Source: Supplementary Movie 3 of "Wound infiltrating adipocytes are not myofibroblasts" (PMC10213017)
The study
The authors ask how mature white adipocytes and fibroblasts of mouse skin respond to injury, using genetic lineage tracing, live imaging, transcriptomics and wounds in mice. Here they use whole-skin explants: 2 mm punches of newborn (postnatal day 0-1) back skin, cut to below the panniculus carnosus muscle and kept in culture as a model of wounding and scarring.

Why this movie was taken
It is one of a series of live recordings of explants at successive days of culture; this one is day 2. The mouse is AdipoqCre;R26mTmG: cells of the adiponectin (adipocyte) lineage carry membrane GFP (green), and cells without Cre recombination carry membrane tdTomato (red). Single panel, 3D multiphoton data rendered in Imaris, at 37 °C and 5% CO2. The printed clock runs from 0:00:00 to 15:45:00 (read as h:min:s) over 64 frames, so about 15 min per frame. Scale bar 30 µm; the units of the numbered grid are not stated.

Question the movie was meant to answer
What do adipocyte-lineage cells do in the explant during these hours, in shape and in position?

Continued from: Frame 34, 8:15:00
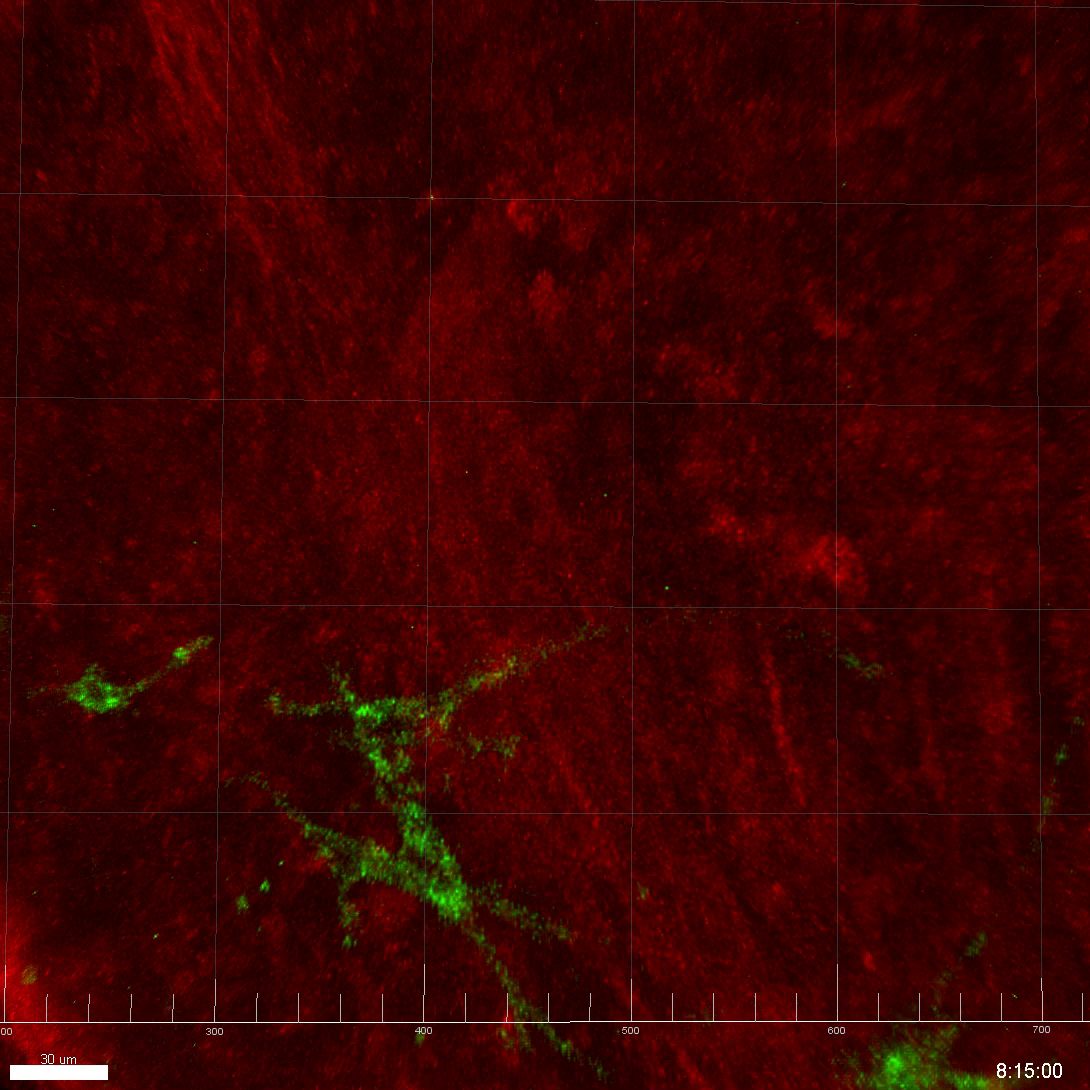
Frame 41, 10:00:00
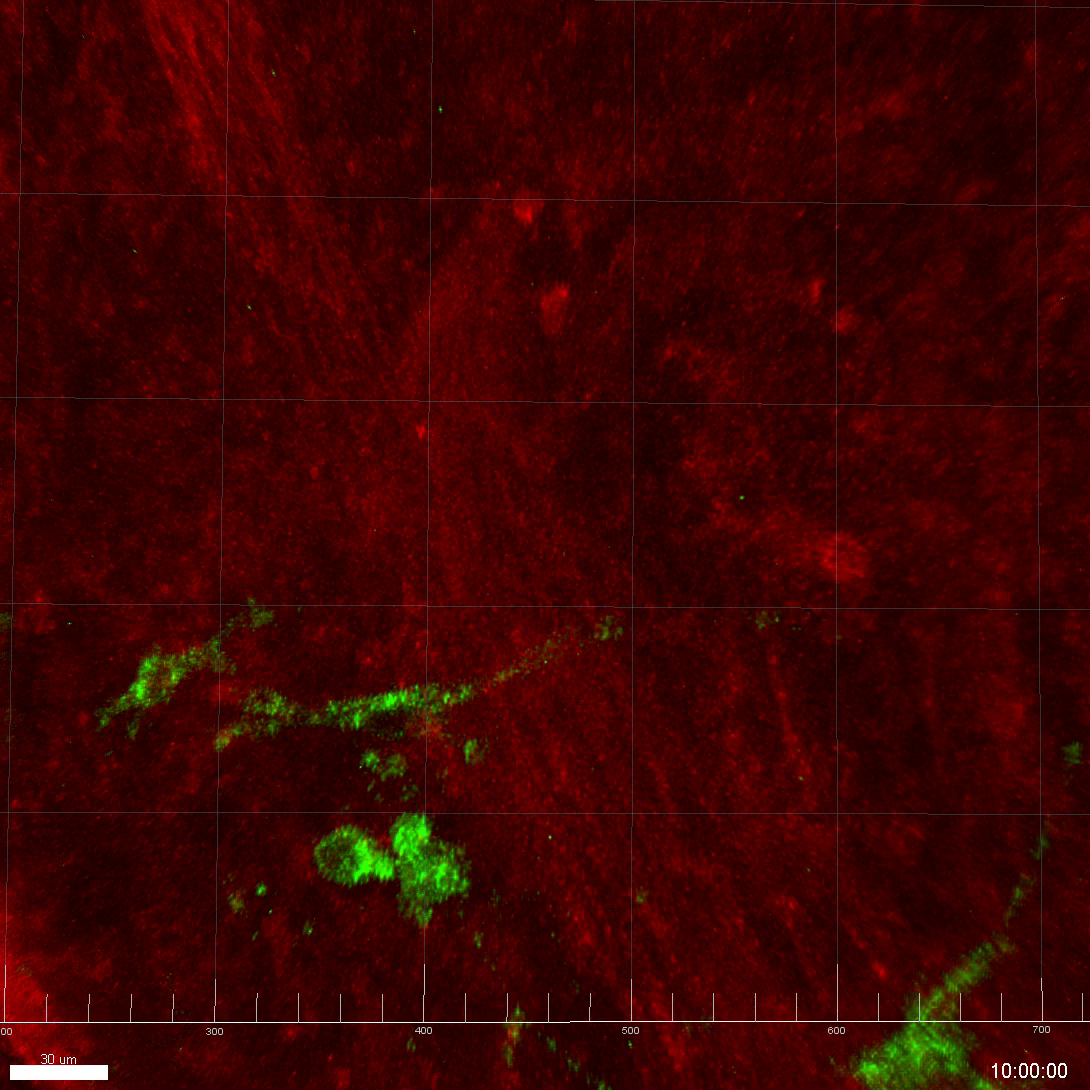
The branched and triangular adipocyte-lineage cells abandon their spread shape and round up, the most abrupt change so far. Both are still elongated at 8:45. By 9:00 their bodies thicken while the branched cell keeps its long lower arm, and by 9:30 most processes are gone, leaving dotted remnants along their former course. This suggests adhesion release with strong cortical contraction. At 10:00 a ring-like body about 19 µm across sits beside a brighter, two-lobed mass. Entry into mitosis, with the lobes perhaps daughters, would explain this. So would early death with blebbing, or non-mitotic rounding. Without a nuclear marker none is settled, and respreading or fragmentation should help.

The rounding is not general. As its link to the branched cell breaks, the two-armed cell straightens into a spindle with a longer rear end, and the far-edge cell rebuilds its process. The isolated spindle's body reverses about 17 µm toward the array while tdTomato-positive landmarks stay put, so its earlier movement was back-and-forth rather than directed migration.

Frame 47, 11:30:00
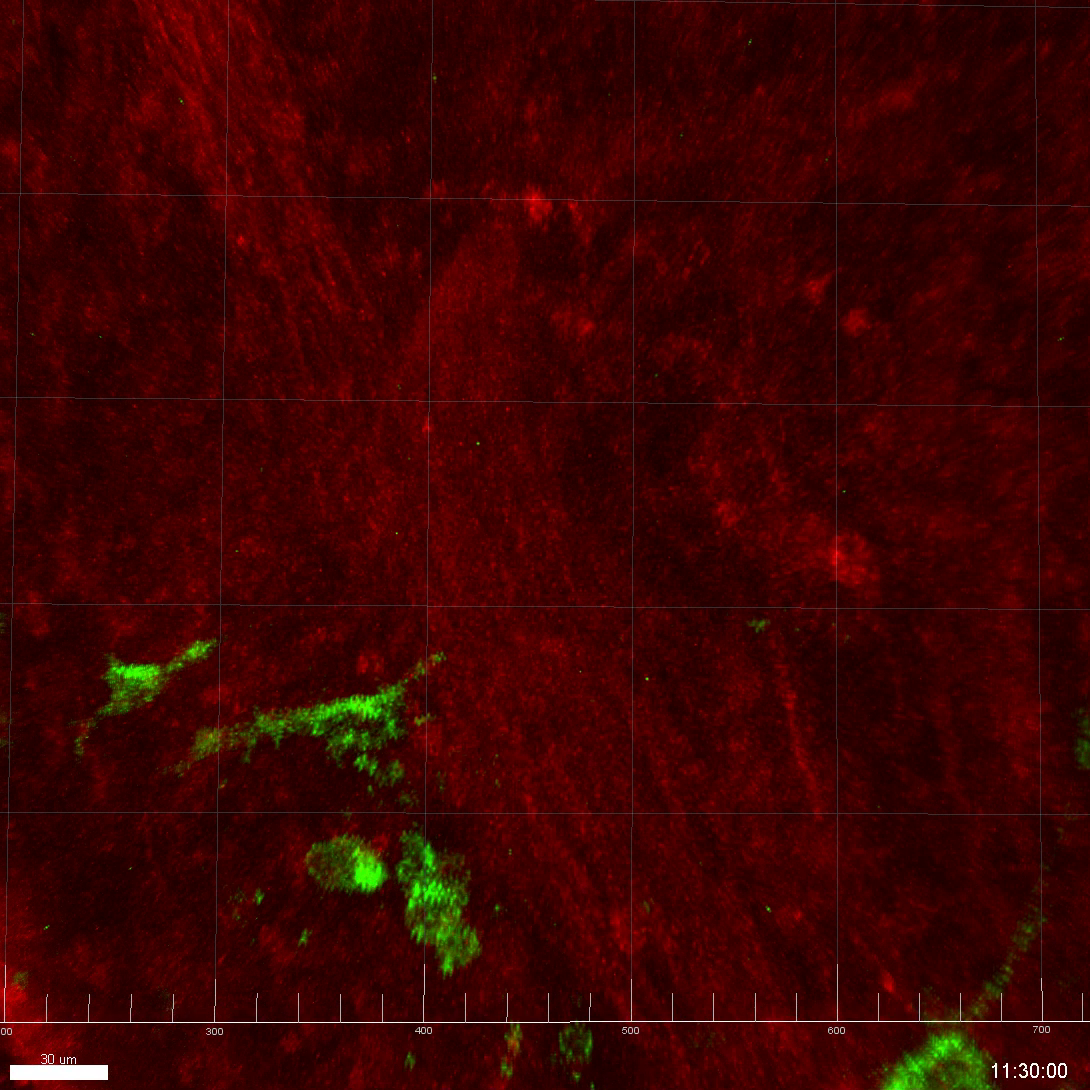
The rounded adipocyte-lineage cells do not respread fully, and one of them probably sheds a part. The branched cell's rounded mass pushes out a faint lobe by 10:45; by 11:00 the lobe is gone and a free ring-like membrane-GFP body about 10–12 µm across lies some 35 µm further out, then moves nearly 20 µm more by 11:15. It could be that lobe, detached, or another cell entering the imaged depth. The triangular cell's ring-like body keeps its size, but membrane GFP fades around most of its rim and gathers on the side facing its neighbour, whose link thins until a gap of about 3 µm opens by 11:30. The branched cell's mass lengthens to roughly 45 µm, perhaps beginning to respread. Both have now been rounded for about two hours, whereas mitosis in cultured human cells takes under an hour (PMC10620154), which weakens simple mitotic rounding. Early death with blebbing stays plausible.

The two-armed cell loses about 50 µm of its long arm, which disappears, briefly returns at 11:00, then retracts again. Its body thickens and merges with spots below it, so some remnants I assigned to the branched cell may be its own. The isolated spindle shortens and condenses. The far-edge cell now outlines a dim centre, possibly a nucleus, vacuole or lipid. Nearby tdTomato-positive landmarks move only a few micrometres, so these changes are largely the cells' own.

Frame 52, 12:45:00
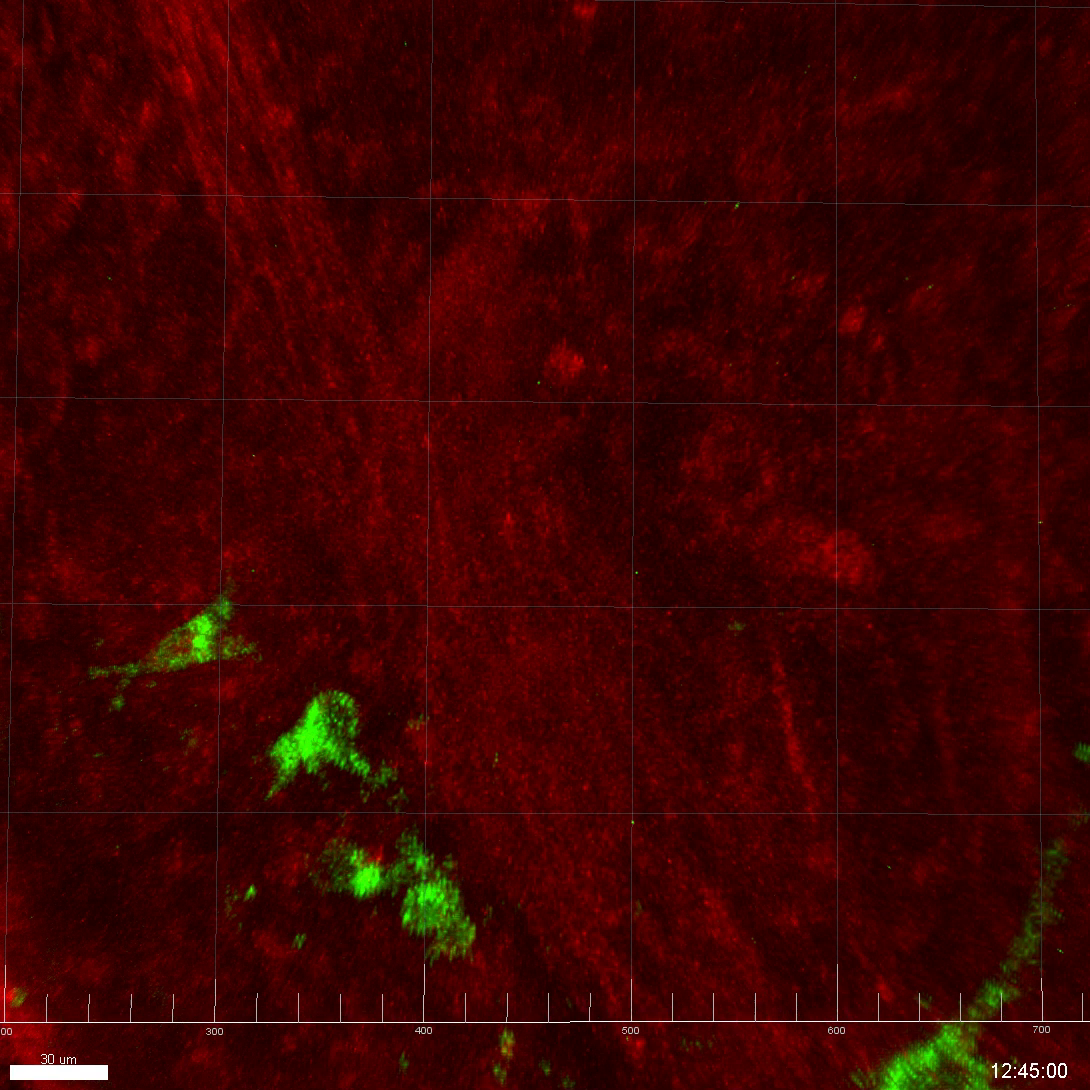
The isolated spindle moves its body again, about as far as in its earlier retreat but in roughly the opposite direction. Its bright body travels roughly 25 µm in 75 minutes, up into the leading arm it already held. The front forks by 12:15 and the rear is drawn out and thins, while the tdTomato-positive streak and nearby mass stay put. This fits protrusion, body advance and delayed rear release, but after its earlier reversals direction is not assured.

The two-armed cell collapses in the opposite sense. Both ends shorten by 12:00 and most of the remainder withdraws by 12:15, reducing an approximately 80 µm band to a compact, bright arch that keeps two short legs. Probably adhesions release while the cortex contracts, as in the earlier rounding, though incompletely.

The gap between the rounded bodies closes again by about 12:00, so their separation was not sustained. The branched cell's mass shortens slightly, so my suggestion of respreading looks wrong. The triangular cell's ring meanwhile loses about a third of its footprint after 11:45, leaving mostly the bright spot facing its neighbour beside a tdTomato-positive body. That fits shrinkage in early death, or part of the cell leaving the imaged depth. The far-edge cell thickens its long process.

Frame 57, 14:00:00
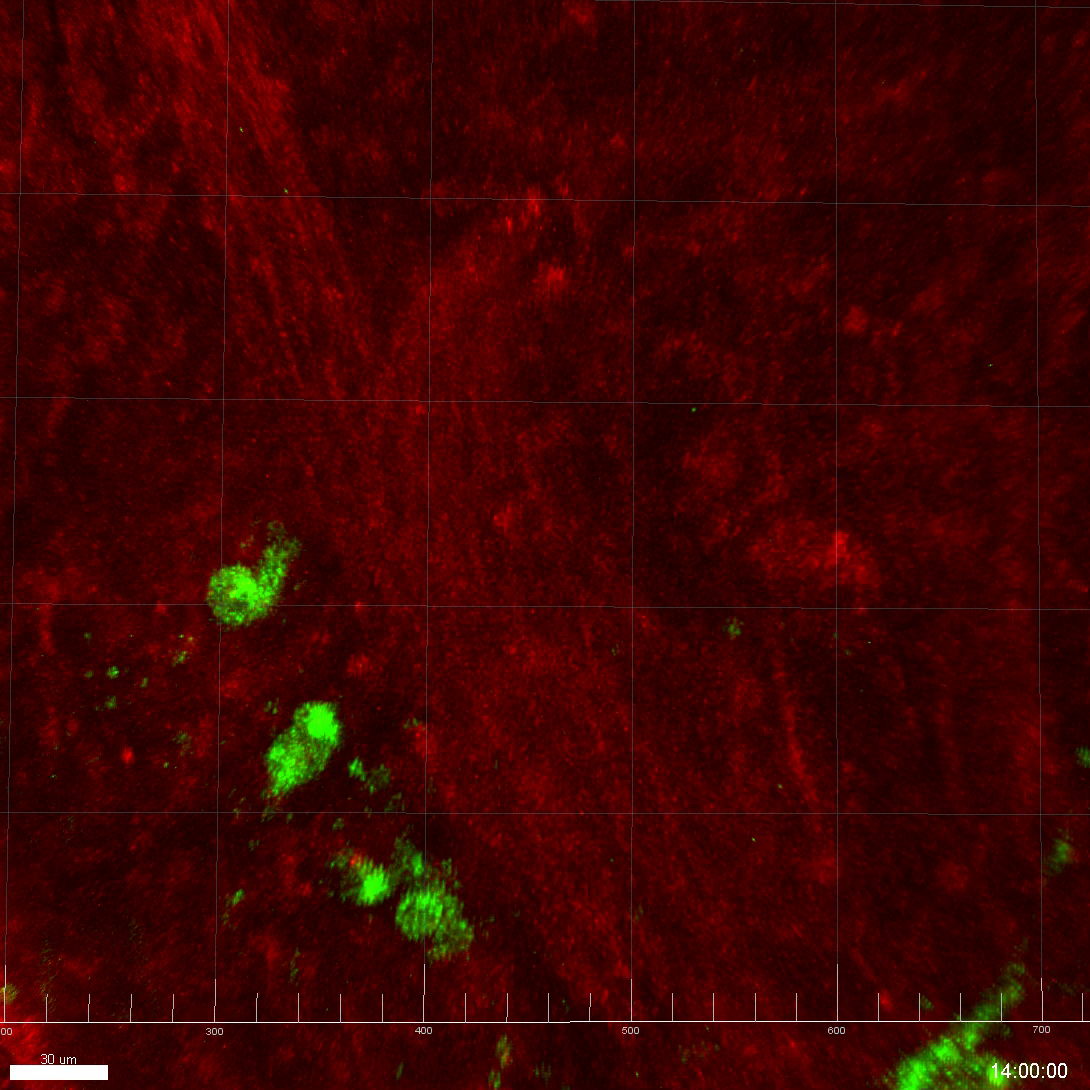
The isolated adipocyte-lineage cell completes its advance, then rounds up and stops. Its body moves another 20 µm or so, mostly by 13:30, when the long rear process releases, leaving membrane-GFP fragments along its former course. It becomes a ring roughly 20 µm across that stays put, partly fills in and keeps one forward process. Loss of adhesion with cortical contraction probably drives this. The ring alone does not show a return to a lipid-filled adipocyte.

The two-armed cell briefly extends and branches one leg from 13:15, then withdraws it by 14:00 as the other breaks into fragments, leaving a compact oval. Rounding is therefore no longer confined to the first pair. In that pair the branched cell's mass changes little, but the triangular cell keeps shrinking, to about half its 10:00 footprint. Synchronous mitosis seems a poor general explanation; a shared cue or culture or imaging stress is possible. The far-edge cell keeps a shortened, fragmenting process.

Meanwhile a small tdTomato-positive body, perhaps an immune cell, travels about 25 µm as other landmarks stay put.

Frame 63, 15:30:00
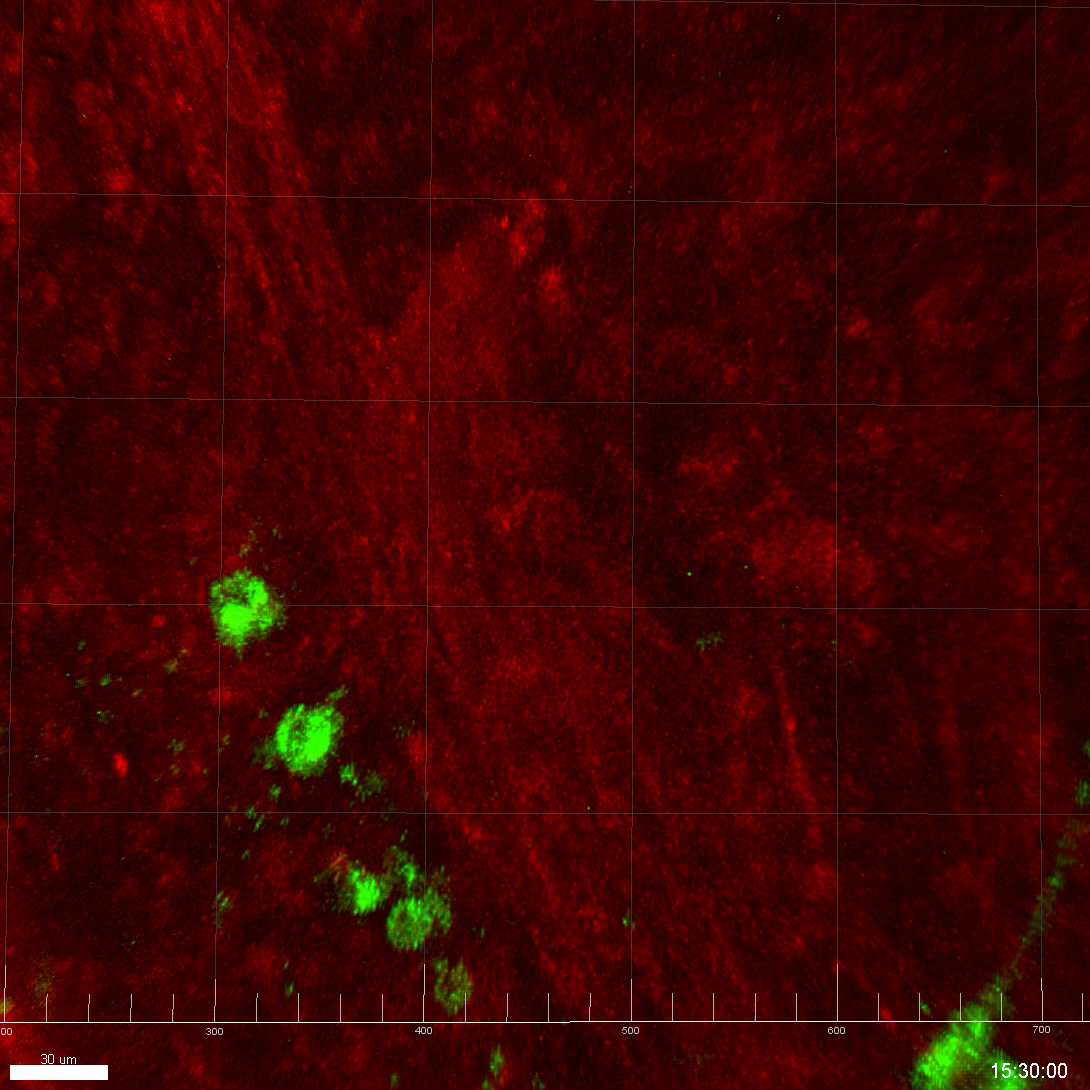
The adipocyte-lineage cells near the old array stay rounded, and one rounded body now visibly loses a part. The faint outer lobe of the branched cell's mass stays attached until 15:15, then lies about 13 µm further out at 15:30, separated by a gap and about 11 µm across. It resembles the free ring-like body seen at 11:00, so repeated shedding is possible. Fragmentation, late separation of daughters, or an overlapping cell moving away could explain it; one frame cannot decide. With the triangular cell still reduced to a bright remnant beside a tdTomato-positive body, the first pair now looks more like cells in trouble than cells dividing.

The isolated cell withdraws its last process by about 14:30 and remains a ring for most of the interval, so rounding has outlasted its migration. The two-armed cell contracts from an oval to a rounder body, yet puts out a short process from 14:30 that persists, so its cortex is still active. The far-edge cell, by contrast, re-forms a thin process roughly 70 µm long, and tdTomato-positive landmarks move only a few micrometres. Local rounding therefore coexists with continued extension elsewhere, arguing against a uniform culture-wide failure.

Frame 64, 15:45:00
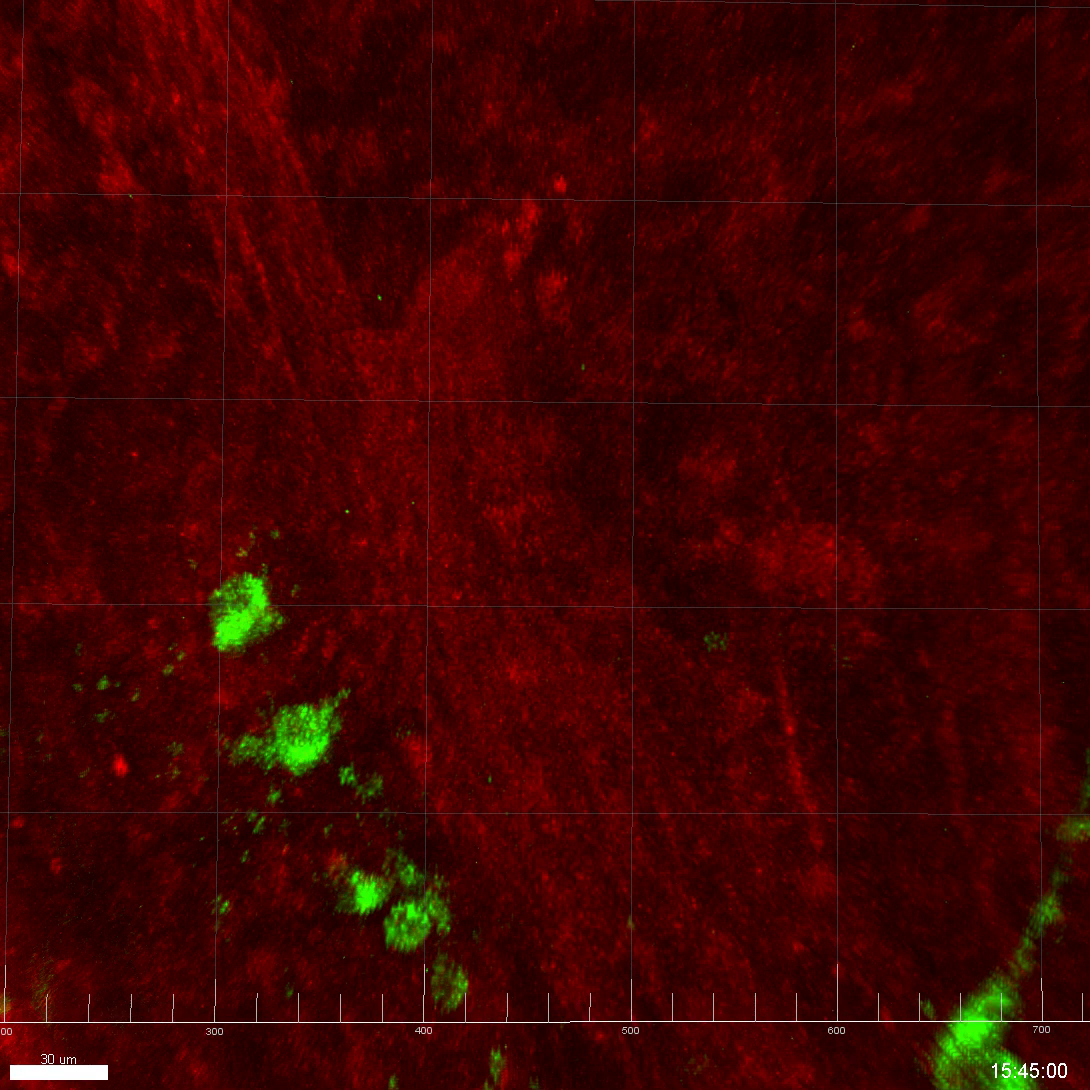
The rounded adipocyte-lineage cells still have active edges at the end of the recording. In this last step the two-armed cell pushes out a blunt process of roughly 12 µm on the side away from its existing short one, so its body loses its round outline. The isolated cell stays in place but turns angular, with membrane GFP concentrated along two sides of a dim centre. This suggests renewed cortical activity, perhaps early respreading, and argues against these two cells being dead, though one frame cannot show that it lasts. The lobe lost by the first pair stays where it landed, so its separation was real, but its cause remains open. Nearby membrane-GFP fragments also hold position, probably stuck to matrix.

The far-edge cell's process thickens and becomes beaded, while its brightest region advances about 8 µm and tdTomato-positive landmarks stay put.

Over nearly 16 hours, these cells repeatedly extended, retracted and rounded; only the isolated cell clearly sustained a body movement, and none showed an obvious return to a lipid-filled form.

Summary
In this wounded newborn skin, adipocyte-lineage cells, marked permanently by membrane GFP, behave as motile, contractile cells within a slower tdTomato-positive tissue. From the start most are branched or spindle-shaped, with no obvious lipid-filled outlines; one compact oval cell fades away by about 5:00. Until about 2:15 the whole field draws together, by about 8% along one axis and 6% along the other, carrying the far-edge cell at least partly. It pauses until 4:15, then slowly spreads again by a similar amount; the step-by-step shifts are small, so later changes are mainly the cells' own. Through 8:45 the cells extend, retract and regrow processes, and make and break apparent contacts, probably through actin protrusion, adhesion turnover and myosin contraction. The branched and triangular cells round up between 9:00 and 9:30, and the two-armed cell collapses around 12:15. The isolated cell, after moving back and forth, advances about 45 µm between 11:30 and 13:30, then rounds. The far-edge cell still extends a long process. At 15:45 two rounded cells retain active edges. In the first pair, the triangular cell has shrunk to about half its 10:00 footprint and the branched cell has lost a lobe, probably its second.

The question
Adipocyte-lineage cells continually change shape, but only one clearly sustains a body movement. The movie answers partly. Shape change is clear: branched and spindle forms at 0:00:00 to 8:15:00 become mostly compact by 12:45:00 and 15:45:00, except the far-edge cell. For position, the isolated cell lies roughly 50 µm further on at 15:45:00 than at 8:15:00, while tdTomato-positive landmarks near it move less than 10 µm, and the other way. Its earlier excursions, about 14 µm one way by 2:15:00 and 20 µm back by 7:30:00, and the two-armed cell's stalled advance, argue against uniform directed migration. In this series' other recordings, day 0 cells are mostly compact ovals and day 1 cells a mixture of ovals and branched or spindle forms, so the spread shapes here appear to arise in culture. Few cells are visible, the wound edge is not identified, and the label cannot show whether these cells were once lipid-filled adipocytes.

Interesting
Neighbouring cells round up in turn (9:00–9:30, 12:15–14:00), while the far-edge cell keeps extending. Branched cells in the day 1 recording also round up within 15 hours of imaging, so this is not peculiar to one explant. A local cue, contact-dependent signalling, early death or imaging stress could explain it. Rounding that lasts more than six hours in the first pair is far longer than mitosis, which takes under an hour in cultured human cells (PMC10620154); that pair's shrinkage and shed lobe favour early death, though the active edges elsewhere do not. The rounding is certain; its cause is not. Nuclear and caspase reporters, longer recording and reduced laser exposure would discriminate.

Retracting cells leave membrane-GFP fragments along their former courses, and some hold position. They could be retraction fibres, migrasomes, which form by swelling of such fibres and depend on tetraspanins (PMC9950420), or death debris that might signal to neighbours. I am fairly sure of the fragments, unsure of their identity. Electron microscopy, migrasome markers such as tetraspanin-4, and tracking uptake by tdTomato-positive cells would test this.

The tissue draws together evenly until about 2:15, pauses, then relaxes outward from 4:15 while cells stay active. Contraction and release by other cells, or recoil and swelling of the cut skin, could drive it. It is not sideways drift, but the explant sinking and rising relative to the viewpoint of the 3D rendering would look alike. Second-harmonic imaging of collagen with myosin inhibition, a fixed depth reference, and a start after prolonged settling would separate these.

